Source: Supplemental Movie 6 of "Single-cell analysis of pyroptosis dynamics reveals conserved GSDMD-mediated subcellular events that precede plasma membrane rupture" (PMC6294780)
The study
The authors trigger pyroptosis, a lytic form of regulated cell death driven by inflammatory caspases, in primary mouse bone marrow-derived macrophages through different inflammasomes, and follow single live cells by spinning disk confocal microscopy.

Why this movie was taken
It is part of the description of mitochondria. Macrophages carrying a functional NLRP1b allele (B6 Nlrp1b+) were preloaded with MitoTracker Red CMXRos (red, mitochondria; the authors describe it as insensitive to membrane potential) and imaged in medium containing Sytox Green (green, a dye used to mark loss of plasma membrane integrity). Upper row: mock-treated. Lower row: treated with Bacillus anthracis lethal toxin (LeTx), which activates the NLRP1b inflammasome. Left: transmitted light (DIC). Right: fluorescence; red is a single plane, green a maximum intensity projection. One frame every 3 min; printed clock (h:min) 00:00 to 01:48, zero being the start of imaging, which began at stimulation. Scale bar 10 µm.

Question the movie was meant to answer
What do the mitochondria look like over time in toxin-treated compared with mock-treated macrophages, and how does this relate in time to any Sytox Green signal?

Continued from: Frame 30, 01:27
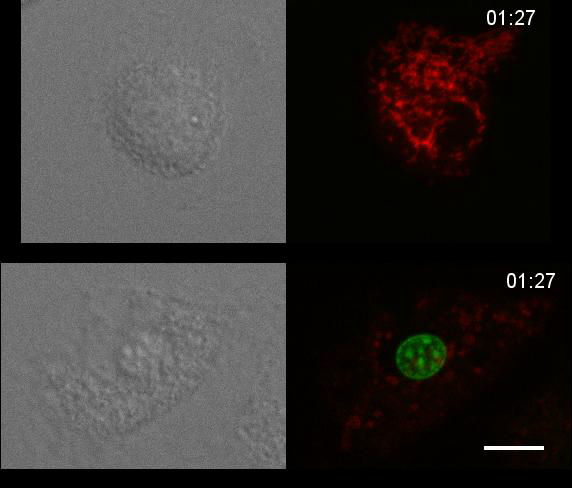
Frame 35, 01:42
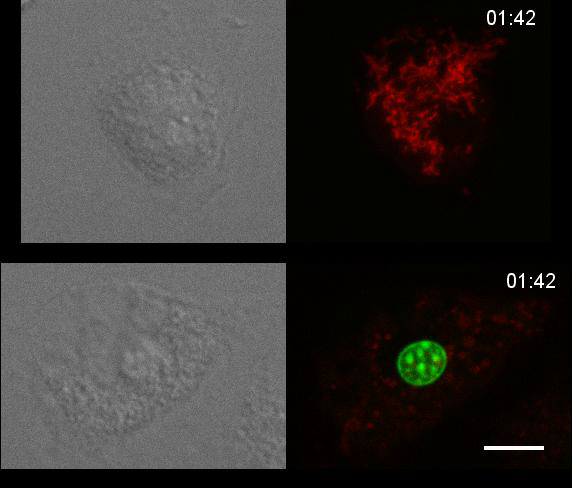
The toxin-treated macrophage now looks like a permeabilized, largely static corpse. Sytox Green has risen by roughly 80% in its nucleus since 87 minutes, most steeply until about 93, and the gain has since slowed to about 5% per frame, as dye binding probably moves toward equilibrium. The probable chromocentres and nuclear rim stand out more clearly, while the nucleus keeps its size and neither condenses further nor breaks up as in classical apoptosis.

Its mitochondria remain dim, rounded bodies, almost all in place for 15 minutes. Transport has probably stopped, as expected if ATP has leaked out or is no longer made and the microtubule tracks have failed; neither is measured here. The granular cytoplasm in DIC is equally still. The smooth arc over the granule-poor zone beside the nucleus stands out more sharply but has hardly moved outward, so the probable low balloon has nearly stopped expanding rather than retracting or visibly bursting.

The mock-treated macrophage still extends thin marginal ruffles, reshapes its curled, branched mitochondria and excludes Sytox. Mitochondria fade from one side of its hollow, probably through movement or focus, so continued imaging alone does not cause the arrest.

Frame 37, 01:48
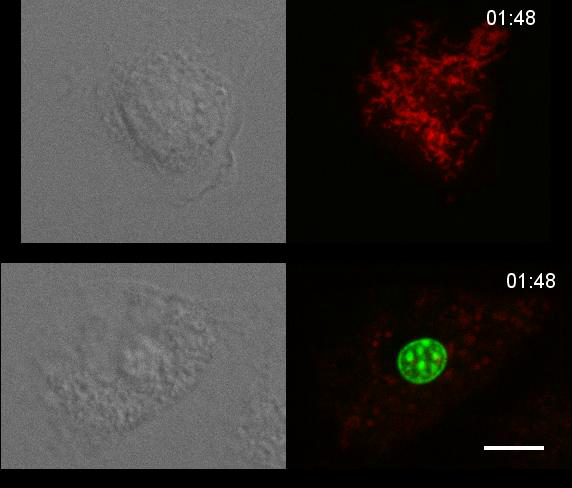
The toxin-treated macrophage has reached a stable dead end. Its nucleus keeps the same size, rim and probable chromocentres, and Sytox Green still creeps up by about 8% between 102 and 108 minutes, so dye entry or binding is slowing but not finished. Its mitochondria stay dim, rounded and in place, so neither network nor transport has returned. The smooth arc over the granule-poor zone persists unchanged in DIC, which favours a lifted plasma membrane, a low balloon, over a passing focal effect.

The mock-treated macrophage remains active: fine tubules now cross its former hollow and reach into one corner of the cell, through movement, focus or both, while a folded ruffle, probably actin-driven, rises along its margin by 108 minutes. It still excludes Sytox.

In this cell, then, mitochondria fragmented at 66 minutes, dye entry became detectable at 69, intracellular motion stopped at about the same time, swelling followed by 84, and none of these reversed. This order, from one cell at three-minute sampling, does not show that mitochondrial damage causes membrane permeabilization; a shared upstream trigger, such as gasdermin D, could produce both.

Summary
NLRP1b is activated by lethal factor's protease activity (PMC7857732); known signalling then activates caspase-1, which cleaves gasdermin D to form plasma membrane pores. Only the outcome is visible here. For the first 63 minutes the toxin-treated macrophage kept a tubular mitochondrial network, repeatedly rearranged by transport, focal shifts or both; apparent fragmentation always reversed and also appeared in the mock-treated cell. Between 63 and 66 minutes the network broke up, with diffuse cytosolic MitoTracker haze, and by 69 only separate round bodies remained. Sytox Green became detectable in the nucleus at 69 minutes, rose faster from about 81 and was still gaining about 4% per frame at 108. Intracellular motion stopped between 66 and 72 minutes, in this cell and in the neighbour, the nucleus rounded, and from about 78 to 84 minutes a smooth, low bulge rose over a granule-poor zone beside the nucleus. No network returned. The mock-treated macrophage stayed motile, kept curled, branched mitochondria and excluded Sytox throughout, so imaging alone does not explain the death.

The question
Mock-treated mitochondria remained tubular and changing to 108 minutes (00:00 to 01:48). Toxin-treated mitochondria looked comparable until 01:03, were fragmenting at 01:06, fully separate and rounded at 01:09, and stayed so to 01:48. Sytox was absent at 01:06, faint at 01:09 and brighter by 01:12. The movie answers clearly for the toxin-treated cell: mitochondrial breakup preceded detectable Sytox, by more than zero and less than six minutes given the sampling. In the paper's companion TMRM movie, the LeTx-treated cell likewise loses mitochondrial signal (93 to 99 minutes) before Sytox shows (about 105 to 108). It answers only partly in general, because one cell per condition is followed, mitochondria are seen in one plane, and smaller ion fluxes could precede Sytox: with another inflammasome trigger and the smaller dye Sytox Blue, TMRM began to fall only after dye entry (PMC5682879). It shows order, not cause.

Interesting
1. The cytosolic MitoTracker haze at 66 minutes, before Sytox, could mean dye leaving mitochondria. This dye binds thiols covalently and is retained after potential is lost (PMC11083894), so the two-thirds fall in signal from 63 to 72 minutes suggests leakage of unbound dye or labelled protein rather than depolarization alone. Confidence is moderate, since defocus also blurs and dims. Fast z-stacks with a matrix-targeted fluorescent protein and a calcium reporter, with and without gasdermin D, would test release and its trigger.

2. The nucleus rounds from an oval about 10 µm long to about 8.5 µm between 66 and 72 minutes, then keeps its size, bright rim and probable chromocentres for about 40 minutes, without apoptotic breakup. I am confident of the second part and moderately of the rounding, which the companion Hoechst movie also shows before Sytox. A histone reporter and lamin label would measure both.

3. The dying cell lifts a low, smooth bulge 9 to 15 minutes after Sytox appears, and it then hardly grows. Balloons in the companion LeTx movie with a membrane stain are larger and rise within a few minutes of Sytox. Strong adhesion or thin spreading could limit the bulge here. Confidence is moderate, because DIC does not label membrane. A membrane marker imaged in z-stacks, comparing well-spread and rounded cells, would show whether spreading limits swelling.

